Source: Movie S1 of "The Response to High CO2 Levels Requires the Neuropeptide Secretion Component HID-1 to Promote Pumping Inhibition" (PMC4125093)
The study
The authors expose C. elegans to gas mixtures with raised CO2, count contractions of the pharynx muscles ("pumping"), and use mutants to look for genes and neurons that may influence pumping under these conditions.

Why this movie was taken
It shows the basic pumping assay in a wild-type animal under a dissecting microscope, with no fluorescent marker. In the assay, a single 1-day-old adult sits on an agar plate with bacteria, under a gas-flow chamber at 22°C. The gas is first normal air (21% O2, 79% N2), then a mixture with 10% CO2. Left: the main view, with a yellow box. Upper right: a yellow-framed enlargement of the boxed region, whose position changes between frames. Text at right names the gas ("normal air", then "10% CO2"). The printed clock runs from 13:59:31 to 14:00:25, 54 s in all. No scale bar; the "VideoMach" text is a software watermark.

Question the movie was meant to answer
Does pharyngeal pumping in a wild-type worm differ between normal air and 10% CO2, and if so, how?

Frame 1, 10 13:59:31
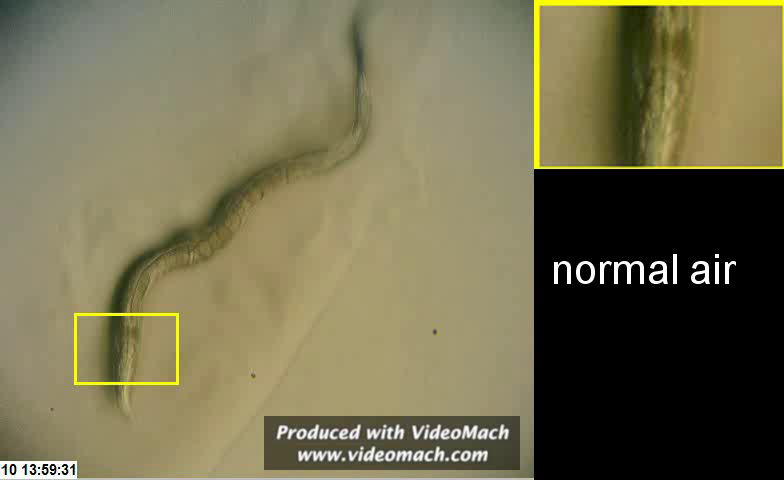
This is one adult hermaphrodite feeding system: a worm on a bacterial lawn, with a neuromuscular pump, the pharynx, just behind its mouth. In each pump, muscle of the corpus, anterior isthmus and terminal bulb contracts and opens the lumen to draw in bacteria; relaxation expels liquid and traps the cells, while the terminal bulb's grinder breaks food before it enters the intestine. From other work, the muscle can generate its own rhythm, but only while tonic acetylcholine is present; cholinergic MC neurons pace it to roughly four pumps per second, with each contraction lasting about 0.2 s, and glutamatergic M3 neurons shorten it [PMC4791602]. CO2 is also known to be sensed by neurons including BAG, AFD and ASE [PMC3115024], so the gas switch could alter pumping through neural signalling, though a direct effect on muscle, for example through acidification, is possible.

The worm is now in normal air, giving the baseline. Its body holds the smooth alternating bends of crawling posture, produced by opposed dorsal and ventral muscles, although one frame cannot show whether it is moving. The opposite end thins gradually into a dark streak that could be tail or the groove behind it, so the blunter boxed end is probably the head; the dark patch there may be the terminal bulb or the front of the intestine. Pump rate needs successive frames, so feeding cannot yet be judged.

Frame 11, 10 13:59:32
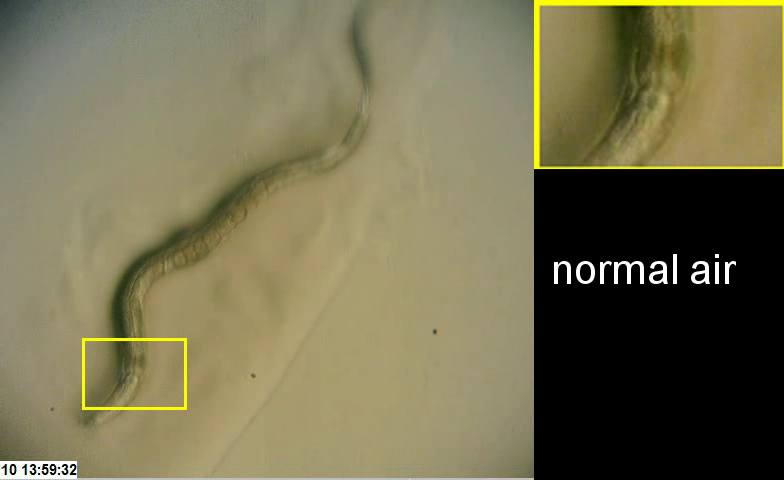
The worm is crawling forward. Its boxed end leads and slides along its own length while the body bends stay nearly in place on the agar and the tail is drawn along behind. This supports the earlier guess that the boxed end is the head. After an almost straight start, the head and neck swing to one side, probably because body-wall muscle shortens on the inside of the bend while inhibitory GABA motor neurons relax the opposite side. From other work, head motor circuits start such bends and proprioception helps pass them backward.

The dark patch is probably the front of the intestine rather than the terminal bulb: it travels with the neck just behind a paler, rounded area, a better candidate for the bulb.

The pharynx is probably pumping too, but its rhythm cannot be separated from the sliding and bending of the head here. The baseline therefore shows active locomotion in air, not yet a pump rate.

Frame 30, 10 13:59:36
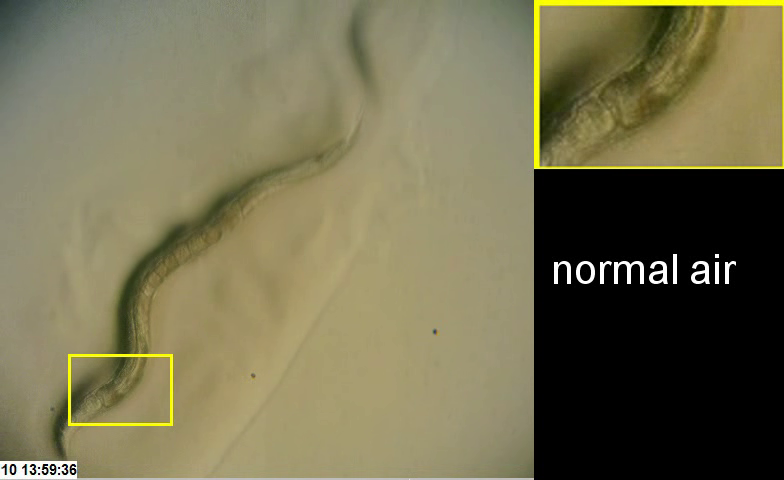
The worm keeps crawling forward in air, but slowly, covering about a tenth of its length in four seconds while the rear body follows the path ahead of it. From other work, well-fed worms slow on bacteria, partly through dopamine neurons that sense the lawn; that probably applies here. The nose meanwhile flexes one way, back, and the way it began, ending sharply bent. These swings outpace the body wave, so they resemble foraging, probably driven by head motor neurons such as RMD and SMD. The tail draws away from a dark streak that stays put, so that streak is the worm's groove.

The pharynx shows the first evidence of pumping. A rounded terminal bulb sits in front of the dark intestine, with a clear border between them, and the dark mark at its centre, probably the grinder and lumen, switches between ring, spot and crescent from one view to the next. The intestine just behind moves and bends with the same neck yet keeps its pattern, so bending and focus alone are a poor explanation. The pharynx is therefore probably pumping in air. At only five or six views per second, though, four or five strokes per second cannot be counted.

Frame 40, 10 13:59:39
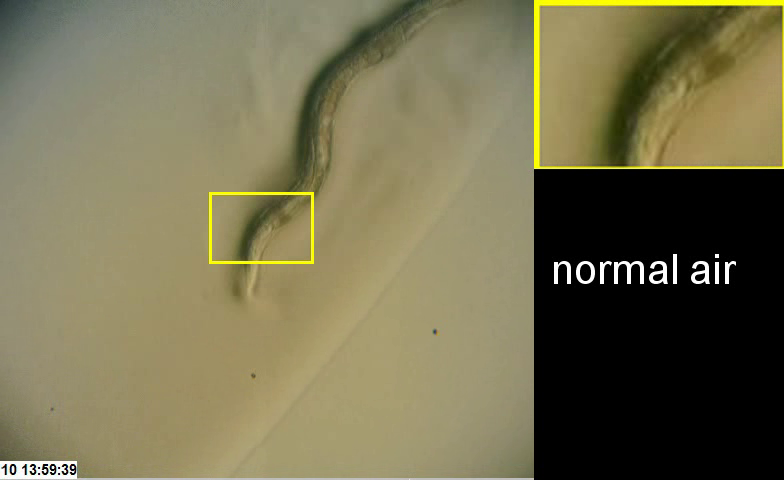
The worm almost stops travelling while its head keeps searching. The large jump across the view is not locomotion: the body, its groove and the ridge and blotches on the agar shift together, so the plate was moved to keep the animal in view. Measured against the agar, the mid-body bends and the front of the intestine barely advance. The head curls into a hook, then opens again within about two seconds. Body-wall muscle in the head and neck is therefore active while the body wave that produces thrust is weak, consistent with the food-related slowing suggested earlier and with partly separate control of head and trunk muscle. A brief spontaneous pause is also possible.

Before the plate moves, the interior of the terminal bulb again changes from view to view while the intestine behind it keeps its pattern, so pumping in air probably continues. The recording then skips, with about two seconds passing in three or four frames, and the neck curves out of focus, so no stroke can be followed and no rate can be counted.

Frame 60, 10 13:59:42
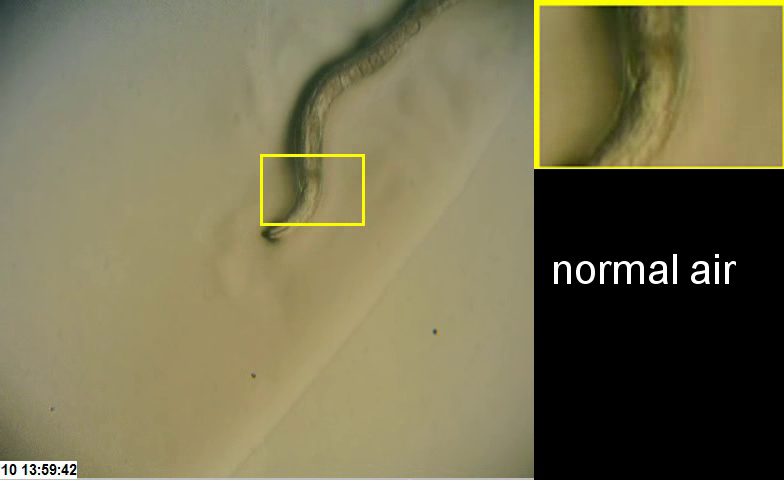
The worm breaks off its forward searching and makes a short reversal. The head first sweeps far to one side and curls, then swings back, and in roughly the last second the nose and neck withdraw. The ridge and blotches on the agar stay still this time, so the animal itself is moving: the front of the intestine retreats along the path the neck had occupied, while the trunk largely keeps to its bends. From other work, interneurons such as AVA and AVE drive A-type motor neurons to send the body wave from tail to head; that circuit is probably active here. Because the gas is still labelled normal air, this is probably a spontaneous local-search reversal or a response to touch, and reversals seen later cannot automatically be credited to CO2.

The terminal bulb stays just ahead of the intestine. It is at first too blurred to judge and its visible pattern changes little; when it sharpens midway, its inner marks rearrange between successive views far more than the intestine does. A small dark spot also flashes once in the neck, probably the corpus lumen opening. Pumping in air is therefore likely during part of this stretch, though its rate remains uncounted.

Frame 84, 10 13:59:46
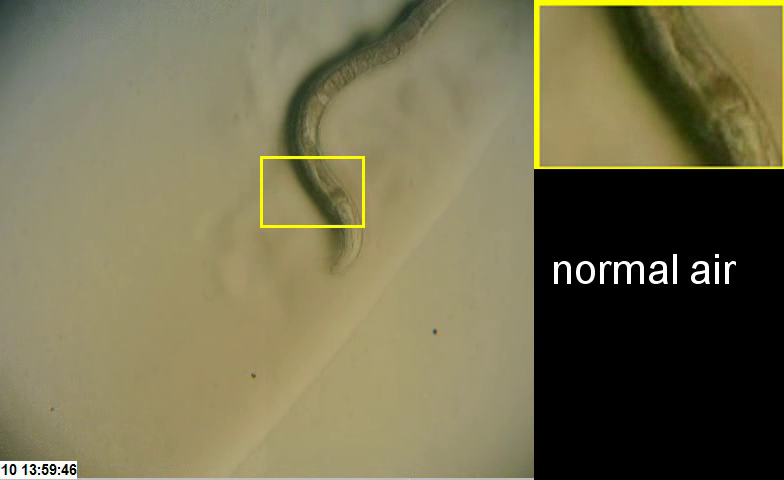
The worm ends its short reversal and sets off forward on a new heading. Its neck withdraws a little further, the head straightens and swings to the side opposite its earlier curl, and then the front of the intestine advances by roughly two body widths, fastest in the last second. The agar stays put, so this is real travel, and the nose finally curls back slightly as head searching resumes. From other work, reversal followed by a head turn reorients a searching worm; here the command probably passes from AVA back to AVB and PVC, which drive B-type motor neurons. The turn is shallow, not an omega bend, and all of it occurs in normal air.

The pharynx probably pumps as the animal turns. Midway along it, well ahead of the terminal bulb, a dark spot appears, rounds up, vanishes, returns and fades within about a second, and moments later dark marks come and go in the bulb itself. Radial muscle opens the lumen when it contracts [PMC4791602], so the spot is probably the corpus lumen opening and closing. This is among the clearest signs of feeding in air, although views about 0.18 s apart can miss strokes and give no trustworthy rate.

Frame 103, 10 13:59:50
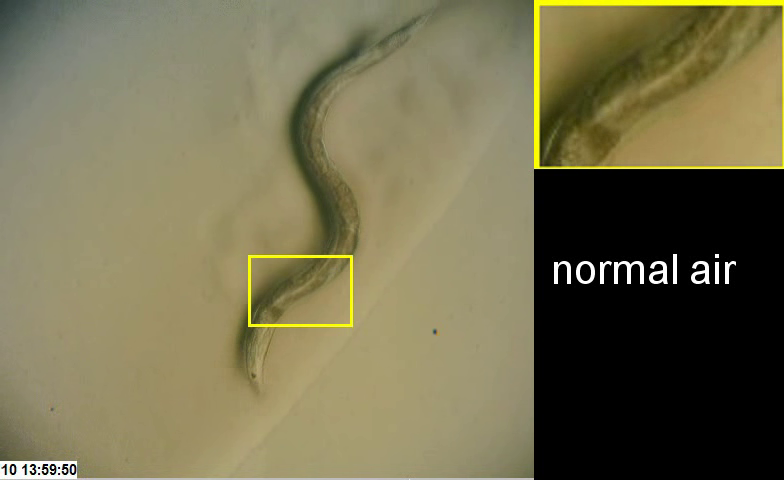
The worm follows its change of heading with a sustained forward run, and the front of the intestine advances by nearly a third of a body length in four seconds, clearly faster than the early crawling. The trunk flows through bends that stay almost fixed on the agar, so the neck's path is passed back along the body and the tapering tail is drawn into view. This fits a well-coordinated wave in B-type motor neurons, so the food-related slowing suggested earlier is not constant. The nose flicks sharply to one side about midway, then swings back, so head searching continues during propulsion.

The pale stripe behind the pharynx is probably the intestinal lumen, flanked by darker, granule-filled gut cells. The terminal bulb shows briefly as a rounded, textured swelling ahead of them, but travel and bending hide any pumping rhythm in this stretch. The dark spot now in the head is not an opened pharyngeal lumen: it is a speck in the optics that the nose has passed beneath.

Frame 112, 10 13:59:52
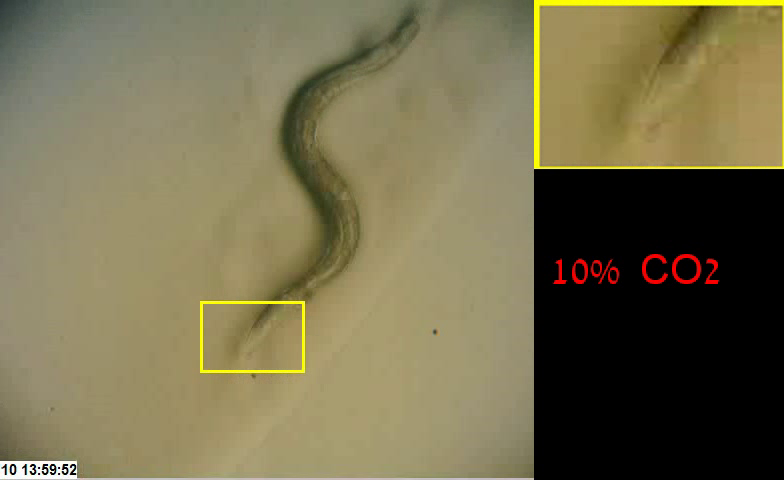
The worm ends its forward run and reverses. It first edges forward while the nose curls to one side and straightens again. Then the front of the intestine draws back by about two body widths through the neck's former position, and the tail is pushed backward. The whole body is therefore backing up along its track, probably under the AVA/AVE and A-type motor neuron drive discussed earlier.

Withdrawal begins nearly a second before the label changes to 10% CO2 and continues after it. CO2 avoidance through BAG and other sensors is known from other work, but this order and the earlier reversal in air make a spontaneous reversal at least as likely, unless gas arrived before the label changed.

Just before the switch, the terminal bulb is clearly outlined ahead of the intestine, and as the neck slides back dark spots appear within the pharynx and change from view to view, probably lumen opening during pumps. Movement prevents a count. The detail then fades as image quality drops at the label change, so this does not show that pumping has stopped.

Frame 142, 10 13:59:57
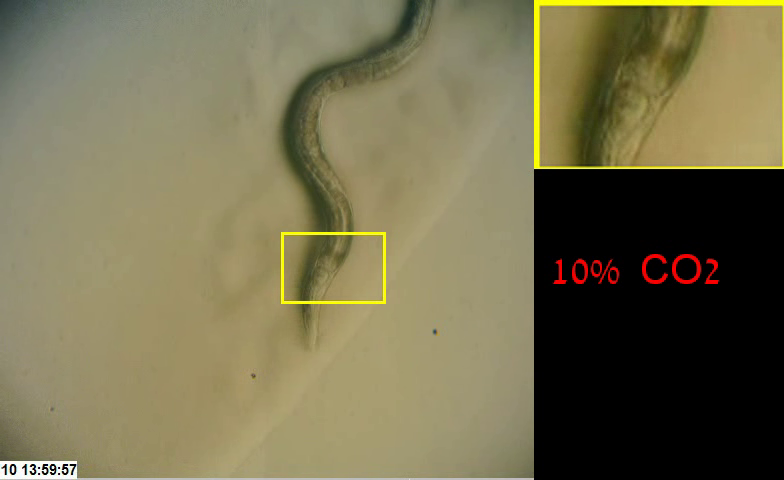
The worm keeps reversing, then nearly stops. After a slight forward movement of the terminal bulb in the first second, the neck is drawn back along its track and the tail is pushed out of view, while the main trunk bends stay almost fixed on the agar. The head swings across to the other side as it withdraws, and in the last second or two the trunk barely moves. Drive for backing, probably through AVA and A-type motor neurons, therefore seems to be fading as the head is reoriented. The longer backing than earlier could reflect CO2 avoidance, but it began before the label changed.

The pharynx still appears active in the first seconds after the label change. The bulb's interior keeps shifting between ring and bar while the intestine behind it holds its pattern, so pumping probably has not stopped at once, or the gas has only begun to arrive. Around 13:59:55 two dark slits open, one just behind the mouth and one farther back, probably the corpus lumen. They stay visible for about half a second, longer than the usual 0.2 s pump [PMC4791602]. That could be one prolonged contraction or repeated pumps each caught open. By the end the bulb sits nearly still, but whether CO2 has inhibited it remains undecided.

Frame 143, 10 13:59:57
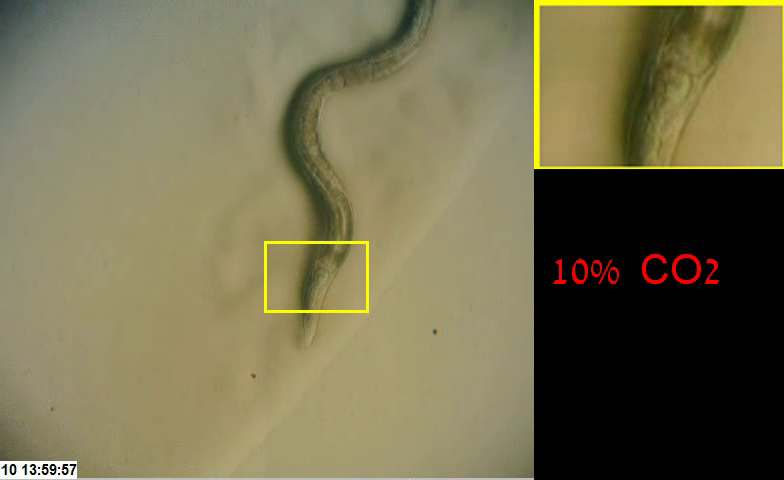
The worm is now almost fully paused under 10% CO2. Within less than a second the trunk bends and the border between terminal bulb and intestine hold their places against the agar marks, and only the nose tip bends slightly to one side. Drive to the trunk muscles for backing has therefore probably lapsed, while head motor neurons still produce small movements. A short pause between reversal and forward crawling would look the same, so this is not yet a CO2-specific arrest.

With the neck still, the pharynx can be compared more fairly. The bulb keeps its rounded outline, a dark central patch and a paler rear margin, and its apparent shift in the enlargement comes only from the box moving. No clear grinder displacement is seen. That is a little more consistent with a quiet pharynx, but two views can catch a bulb pumping several times a second at the same phase, so inhibition remains unproven.

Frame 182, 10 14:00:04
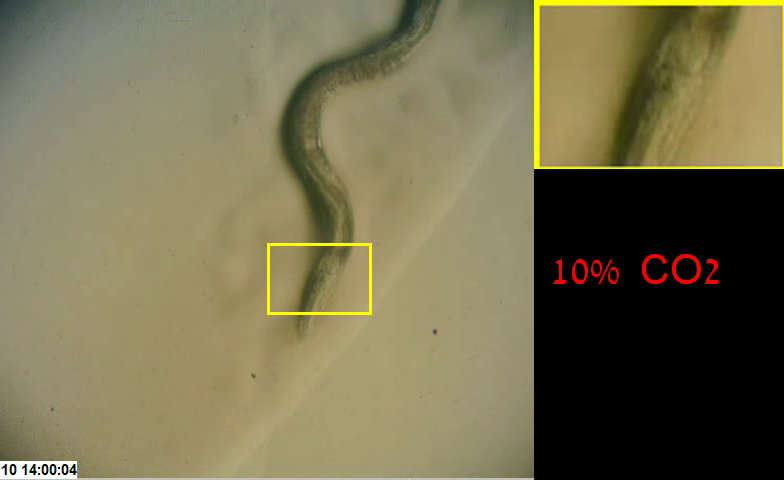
The pharynx falls quiet as the worm settles into a sustained pause under 10% CO2. At first the bulb's interior still alters slightly between views, but from about 14:00:00 its outline and dark central mark repeat almost exactly, view after view, for over three seconds, changing no more than the intestine behind it. In air the bulb changed clearly at the same spacing. Views come only five or six times a second, but at slightly uneven intervals, so a regular rhythm is unlikely to hide at one phase. Pumping has therefore probably stopped or become very rare, and CO2 is the likely though unproven cause.

For about seven seconds the trunk bends stay nearly in place on the agar, apart from slight deepening of the mid-body curve, and the neck draws back only a little. This outlasts the near-stop in air. On food, other worms also slow briefly when CO2 rises [PMC3115024], so CO2-driven slowing is plausible. Muscle is not generally paralysed: the head shifts sideways and back, and the nose tip bends and briefly darkens, probably by tilting out of the focal plane. Head motor neurons therefore remain active while pharynx and trunk are quiet.

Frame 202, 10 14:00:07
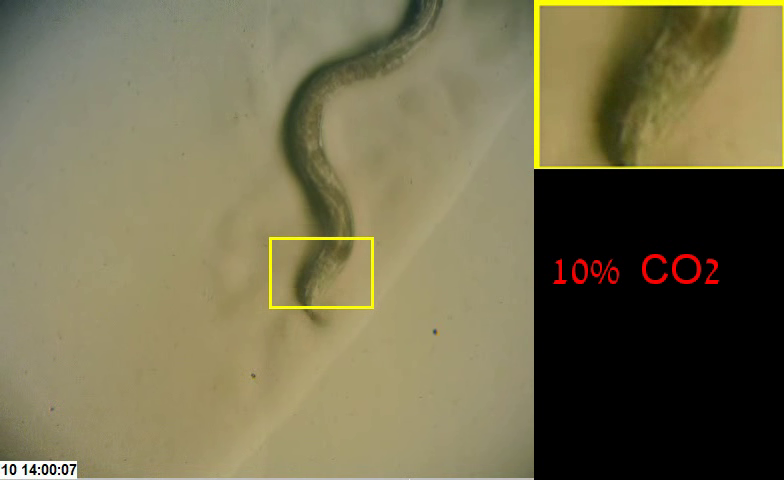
The worm holds its trunk pause under 10% CO2 for about three more seconds while its head goes on searching. The mid-body bends stay fixed against the agar. The nose first tilts, its tip darkening again for a moment, then straightens. In roughly the last half second, the head and neck curl sharply and the nose hooks to the opposite side. This bend reaches further back than the earlier nose flicks, so neck muscle is now shortening strongly on one side, probably driven by SMD and other head motor neurons. With no travel yet, it could be a search movement or preparation for a new heading.

The pharynx stays quiet for most of this time. Before the curl, a thin, dark curved line crosses the terminal bulb, probably the grinder or nearby lumen, and its pattern repeats closely from view to view for about two seconds. Around 14:00:06 the pattern changes within two successive views as the neck tilts; that could be a single pump or only a change of angle. The curl then hides it. Sustained pumping at the normal rate is therefore unlikely here, although an occasional stroke is not excluded.

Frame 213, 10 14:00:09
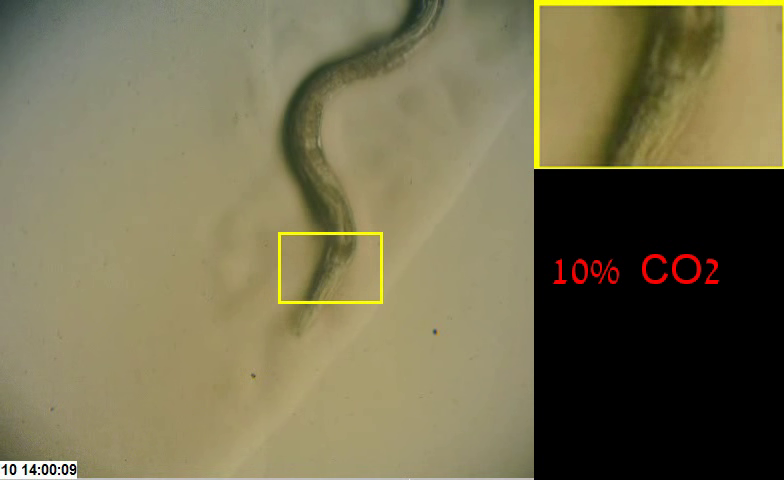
The worm undoes its sharp head curl while the trunk stays paused under 10% CO2. Over about a second and a half, the nose hook opens first. The neck then straightens until the head points obliquely ahead, while the mid-body bends keep their place against the agar marks. So far, the curl looks more like a search movement than the start of a new heading. Muscle on the inside of the bend is probably relaxing as the opposite side shortens. From other work, GABA-releasing RME neurons limit head bends and may contribute. The head circuit therefore still cycles under CO2 while locomotor drive stays low.

The straightening neck exposes the pale junction between the terminal bulb and dark intestine again, along with fine lengthwise lines farther forward that could be pharyngeal lumen or body-wall edges. No repeated grinder displacement stands out, but the bulb's texture shifts with the uncurling and the views are too sparse to follow four or five strokes per second. This stretch therefore adds little to the case for a quiet pharynx.

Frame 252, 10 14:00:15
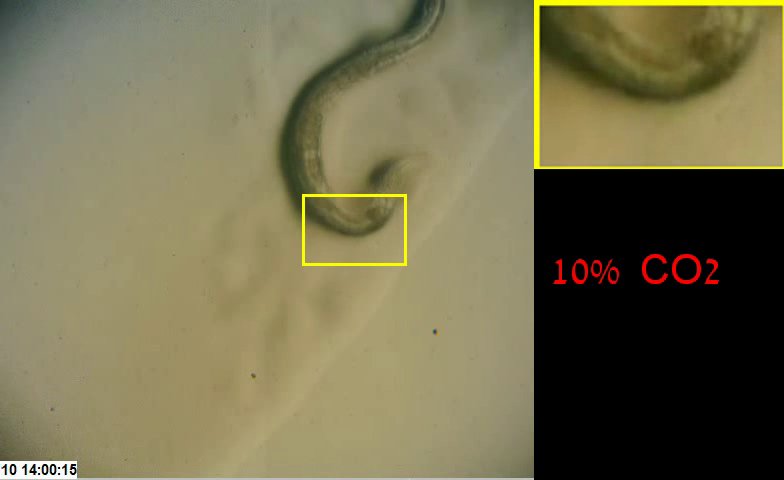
The worm ends its long trunk pause under 10% CO2 with a short backward slip, a deep turn and renewed forward travel. The nose hooks to one side while the front of the intestine withdraws by one to two body widths. The head then straightens, sweeps to the opposite side within about a second and a half and curls into a near-loop. In the last second or two, the intestinal front advances around this bend and the head begins to open along a new heading. This is deeper than the earlier turn in air and resembles an omega turn, though not a full one. From other work, SMD and RIV neurons shape such turns, and B-type motor neurons then drive forward thrust; both probably act here. In feeding worms a CO2 rise causes brief slowing and a strong transient increase in omega turns [PMC3115024], so pause followed by deep turn suits CO2 avoidance, and the return of travel argues against lasting locomotor arrest.

The terminal bulb still looks quiet at the start, its folds and dark lines matching closely from view to view as the neck slowly bends. They then distort in the deep turn and tilt out of focus, so pumping cannot be judged in the later part.

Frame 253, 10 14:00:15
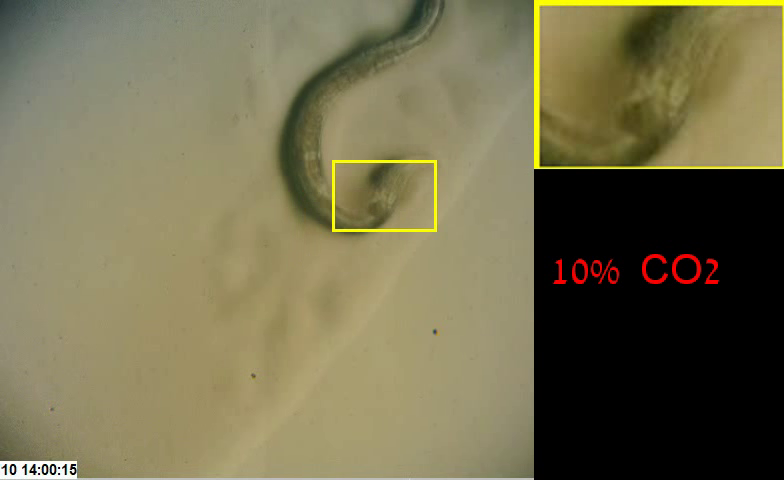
The worm stays in its deep turn under 10% CO2, and less than a second brings only a slight forward creep. The trunk bends hold against the agar marks, while the front of the intestine edges around the inner curve and the head opens a little further toward the new heading. This fits forward drive continuing weakly after the turn, probably through B-type motor neurons, but the shift is too small to tell that from the neck muscles simply relaxing.

The enlargement changes mainly because its box has moved from the bent intestine to the pharyngeal region. It now shows pale, textured tissue, probably the terminal bulb, just ahead of the dark front of the intestine, with the head beyond blurred, probably because it is tilted out of focus. The earlier enlargement showed mostly the intestinal bend, so the two views cannot be compared for grinder displacement, and this moment adds no evidence about whether CO2 has stopped pumping.

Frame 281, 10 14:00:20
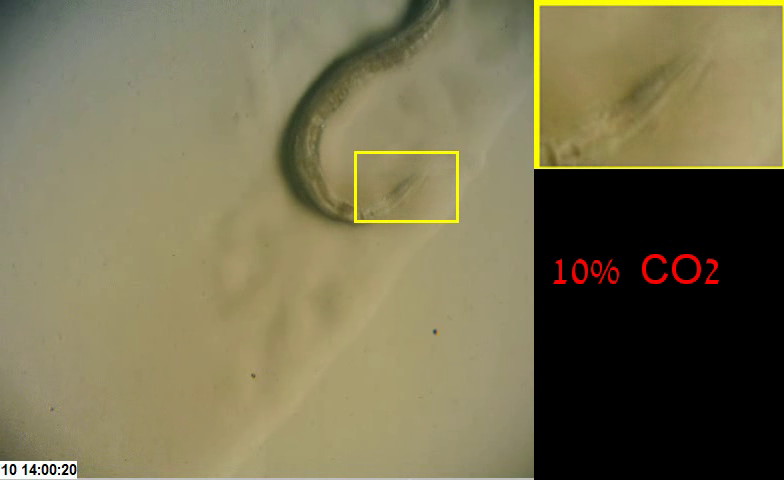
The worm briefly completes its forward start, then backs up again under 10% CO2. For about three seconds the neck straightens and the pharyngeal region creeps forward by roughly half a body width, supporting weak forward drive over simple muscle relaxation. The nose comes into view, hooks to one side, then swings out along the new heading, so head searching continues. In the last second or so the direction flips: the neck and front of the intestine draw back around the bend, and the trunk slides back within its curve. Backing drive, probably through AVA and A-type motor neurons, has likely taken over. This reversal is weak evidence for CO2 avoidance, since reversals also occurred in air and feeding worms elsewhere reversed less while CO2 stayed high [PMC3115024].

The rounded, textured tissue ahead of the intestine, probably the terminal bulb, shows dark cross-lines that keep their arrangement for about two seconds as the neck creeps forward, without the view-to-view rearrangement seen in air. This favours a pharynx that is still quiet. The head then fades, probably tilted out of focus, and the last second cannot be judged.

